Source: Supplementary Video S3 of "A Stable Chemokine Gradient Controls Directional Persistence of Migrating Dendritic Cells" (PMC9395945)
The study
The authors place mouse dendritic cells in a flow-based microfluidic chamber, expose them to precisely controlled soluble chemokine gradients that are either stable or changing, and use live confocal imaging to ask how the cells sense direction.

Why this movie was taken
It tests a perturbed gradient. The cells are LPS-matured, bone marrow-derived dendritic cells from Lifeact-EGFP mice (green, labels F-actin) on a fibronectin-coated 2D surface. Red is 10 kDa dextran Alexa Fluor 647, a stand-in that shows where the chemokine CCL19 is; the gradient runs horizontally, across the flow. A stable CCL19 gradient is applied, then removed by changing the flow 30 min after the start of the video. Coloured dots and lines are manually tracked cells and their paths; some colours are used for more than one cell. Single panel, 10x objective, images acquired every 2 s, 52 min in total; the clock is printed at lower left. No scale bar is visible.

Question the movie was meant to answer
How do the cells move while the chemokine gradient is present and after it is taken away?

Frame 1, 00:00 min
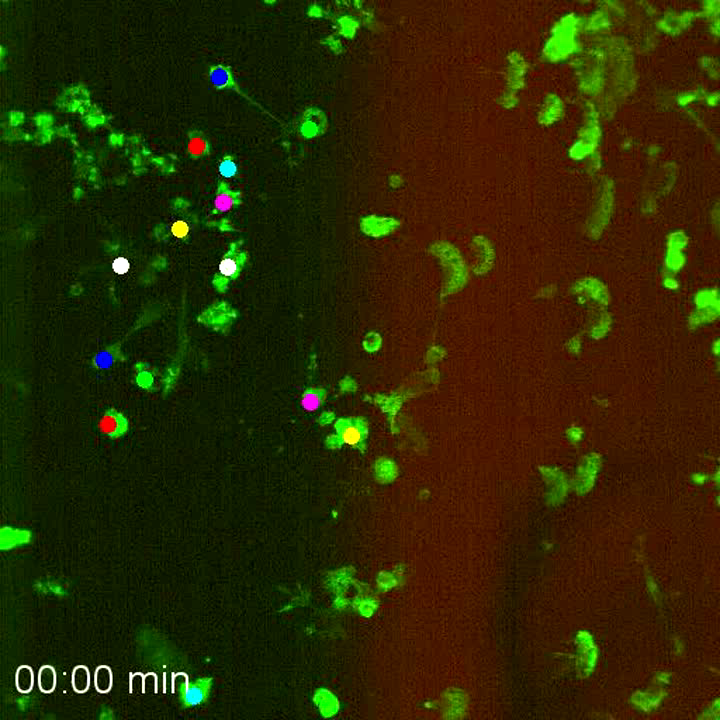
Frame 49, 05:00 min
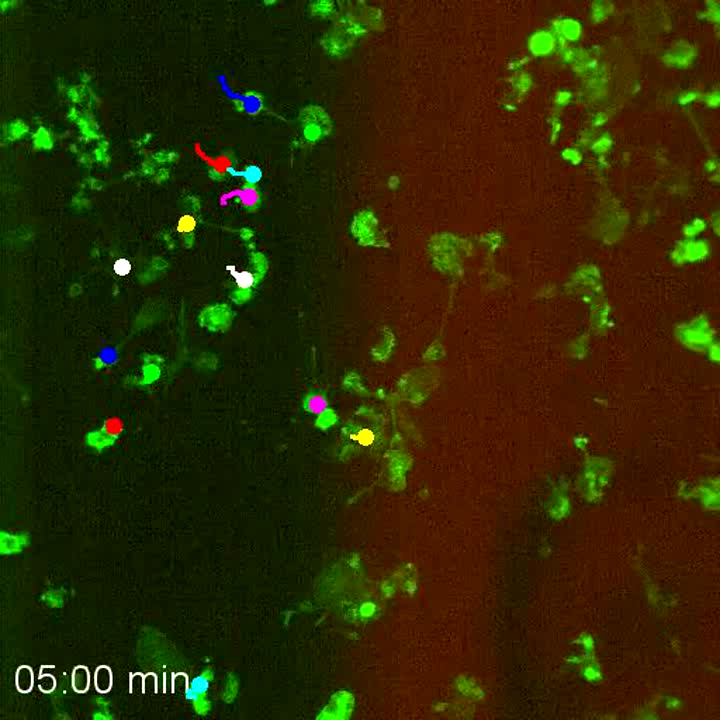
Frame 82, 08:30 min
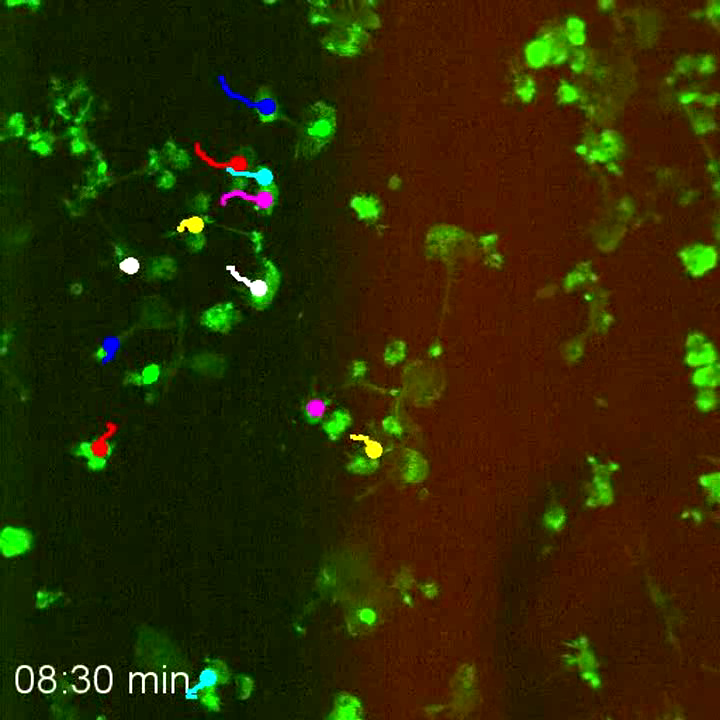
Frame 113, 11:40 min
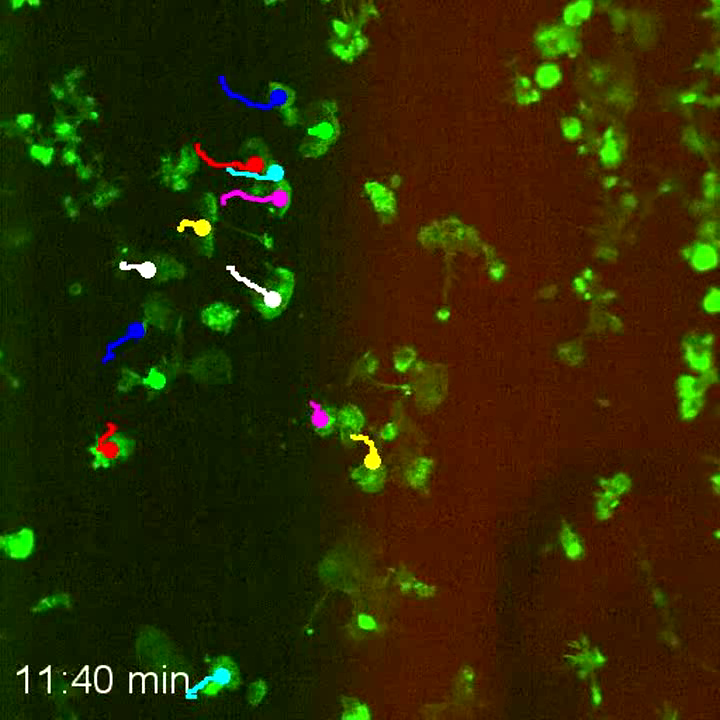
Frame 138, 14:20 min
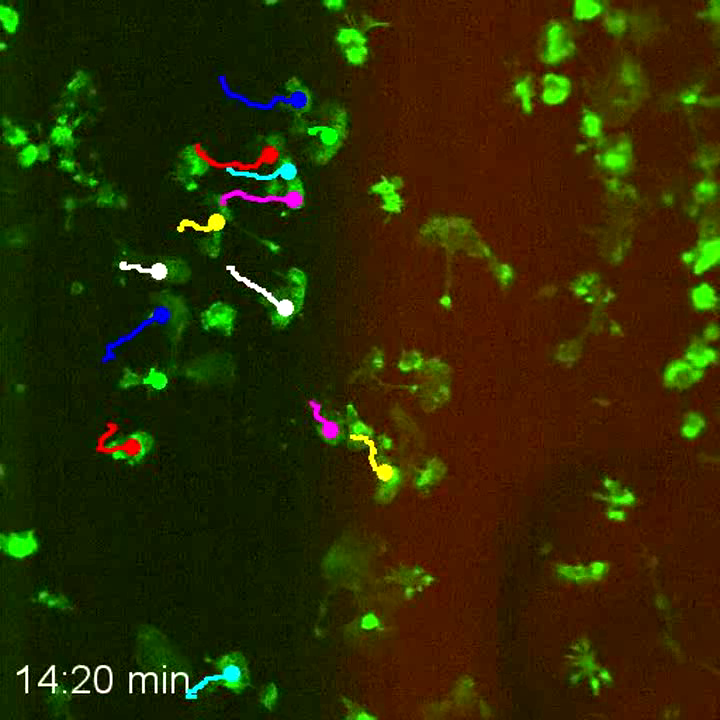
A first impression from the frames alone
Directed migration well outside visible dextran, starting at staggered times. Seen: upper-group cells move up-gradient within the first minutes. Two cells farther back start around 8-10 min, the most distant turns up-gradient around 11-12 min, and the slow starter commits only around 17-20 min. The order broadly follows distance, but the slow starter and cells near the transition break it. Inference: CCR7 may read CCL19 below dextran visibility, low CCL19 may spread slowly outward, or leading cells may relay an attractant to followers. Other work reports that dendritic cells can also act as CCR7-dependent sinks that reshape CCL19.

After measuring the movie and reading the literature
Dendritic cells farther out tend to start later
In one film, ten immune cells starting outside the visible edge of a chemical gradient all moved toward it, the farther ones mostly later; the dye probably under-reports how far the chemical reaches, but what causes the delay was not tested.

What could not be tested comes first: no labelled CCL19 in this run, no CCR7-deficient or sparse cells, no relay blockade, and clock zero is not the stimulus start because dextran is already at plateau. The cause of the delay is therefore inferred.

What is seen: of 14 painted dendritic cells I could measure 12. Ten start about 50-145 um outside the 5% dextran line; all ten move up-gradient, starting between 2.5 and 12.8 min, mostly later with distance (Spearman -0.80). Four of 14 cells break the order, two of them judged by eye, and over all 14 it is not significant (-0.33, p=0.26). The first reader described exactly this, exceptions included.

Painted cells were chosen because they migrate, so I measured green-channel motion without the dots. The x170-240 band moves from the start, x110-170 only after about 4 min, and x60-110 shows no sustained up-gradient motion. The method's floor is about 0.5 px/min.

Other movies disagree. In Video 2, tracked automatically, 15 of 21 tracks outside the 5% line responded, later with distance (0.76, p=0.0009); on each side alone this is weaker, and cells close to the line also waited about half an hour. Video 4 shows no order in 12 cells (0.28, p=0.38), nor in its flow. Videos 1 and 6 were only viewed.

Motion without visible chemokine is largely explained by the paper's own supplement. In Supplementary Fig. S1A labelled CCL19 rises some 80-100 um farther out than dextran (read by eye, another run, unequal baselines), and Fig. 2 places the responsive zone about 100 um outside the visible rise. The farthest cells lie at or beyond that reach, so this is probable rather than shown.

For the staggering, drift of the gradient contributes at most partly: about 12 px in 10 min against starts spread over about 120 px. Slower commitment in weak CCL19 is my preferred but untested reading; plain cell-to-cell variation remains a serious rival. Relay is disfavoured only by an argument from flow rates and by one well-separated cell that turned. Two far cells stopped within minutes of removal, one did not.

The nearest paper opened besides the source, PMC9234131, shows dextran misreports CCR7 ligands, but with the chemokine gradient shorter, in 3D gel. Fig. 4B pools cells and hides start times behind a slow first 10 min. What is left as new is only the start-time-against-distance relation, seen in one of two other movies measured.

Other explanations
(a) Outward drift raising local CCL19 (about 20% as main cause of the staggering). For: iso-levels move out 27 px in 30 min, about 2.5-fold at a fixed point in an exponential tail (inference). Against: only about 12 px in the first 10 min, while starts spread over about 120 px; Video 2's profile moves 1-9 px yet is ordered.
(b) Cell-to-cell variation plus manual choice of migrating cells (about 25%). For: 4 of 14 cells break the order, Video 4 shows none, and Video 2 near cells also wait. Against: order in dot-free flow and in automatic tracks.
(c) Relay of a secreted attractant (about 10%). For: order by distance; many cells touch or are tethered. Against, by inference only: Table S1 flow should sweep a small molecule downstream; redL stands apart yet turns. Not tested.
(d) Self-made gradient by CCR7 uptake (about 5%): flow renews the medium (inference); not tested.
The remainder is the untested commitment delay above.

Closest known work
Nearest opened: PMC9395945 (source): same cells and assay; includes migration in the dextran-dark foot (Fig. 2) and the CCL19/dextran mismatch (S1A). Left as new: only start time against distance. PMC9234131 (opened at passages): labelled CCL19, CCL21 and 10 kDa dextran form differently shaped gradients in 3D collagen, so dextran is a poor general stand-in. Same: surrogate misreports chemokine. Differs: static 3D gel, chemokine gradients shorter than dextran, opposite in direction to S1A; no distance-ordered start in the passages read. PMC8033042 (not opened; abstract opening only): dendritic cells chemotax in an under-agarose CCL19 gradient. Four searches returned no paper on dendritic cell start time against distance, nor the sink study the first reader mentions; that is a limited search.

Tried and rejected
Dense optical flow diverged, replaced by block matching. Green-dot tracking failed. cyanU freezes after about 26 min, probably tracker loss; its onset is unaffected. Drift as sole cause: too small. Far-field dextran change at removal: x20-180 changes by at most about 0.5 grey level of a 60-level plateau, not separable from stray light or compression.
Results against my reading: Video 4 dots unordered, and its block matching shows the two bands just outside the line moving together from 0-4 min (0.87 and 1.52 px/min), with weak rightward motion (up to 0.77) in the farthest bands too, so its outer limit is not clean. Video 2 robustness, by hand from the a check table: left-side wave cells n=5 rho about 0.82, right side n=10 rho about 0.59 (not significant); dropping three responders with net travel under 20 um leaves n=12, rho about 0.65. Of 6 Video 2 tracks inside the line, 3 started after 28 min. Six of 21 outside tracks never responded, including ones at 7, 52 and 70 um.

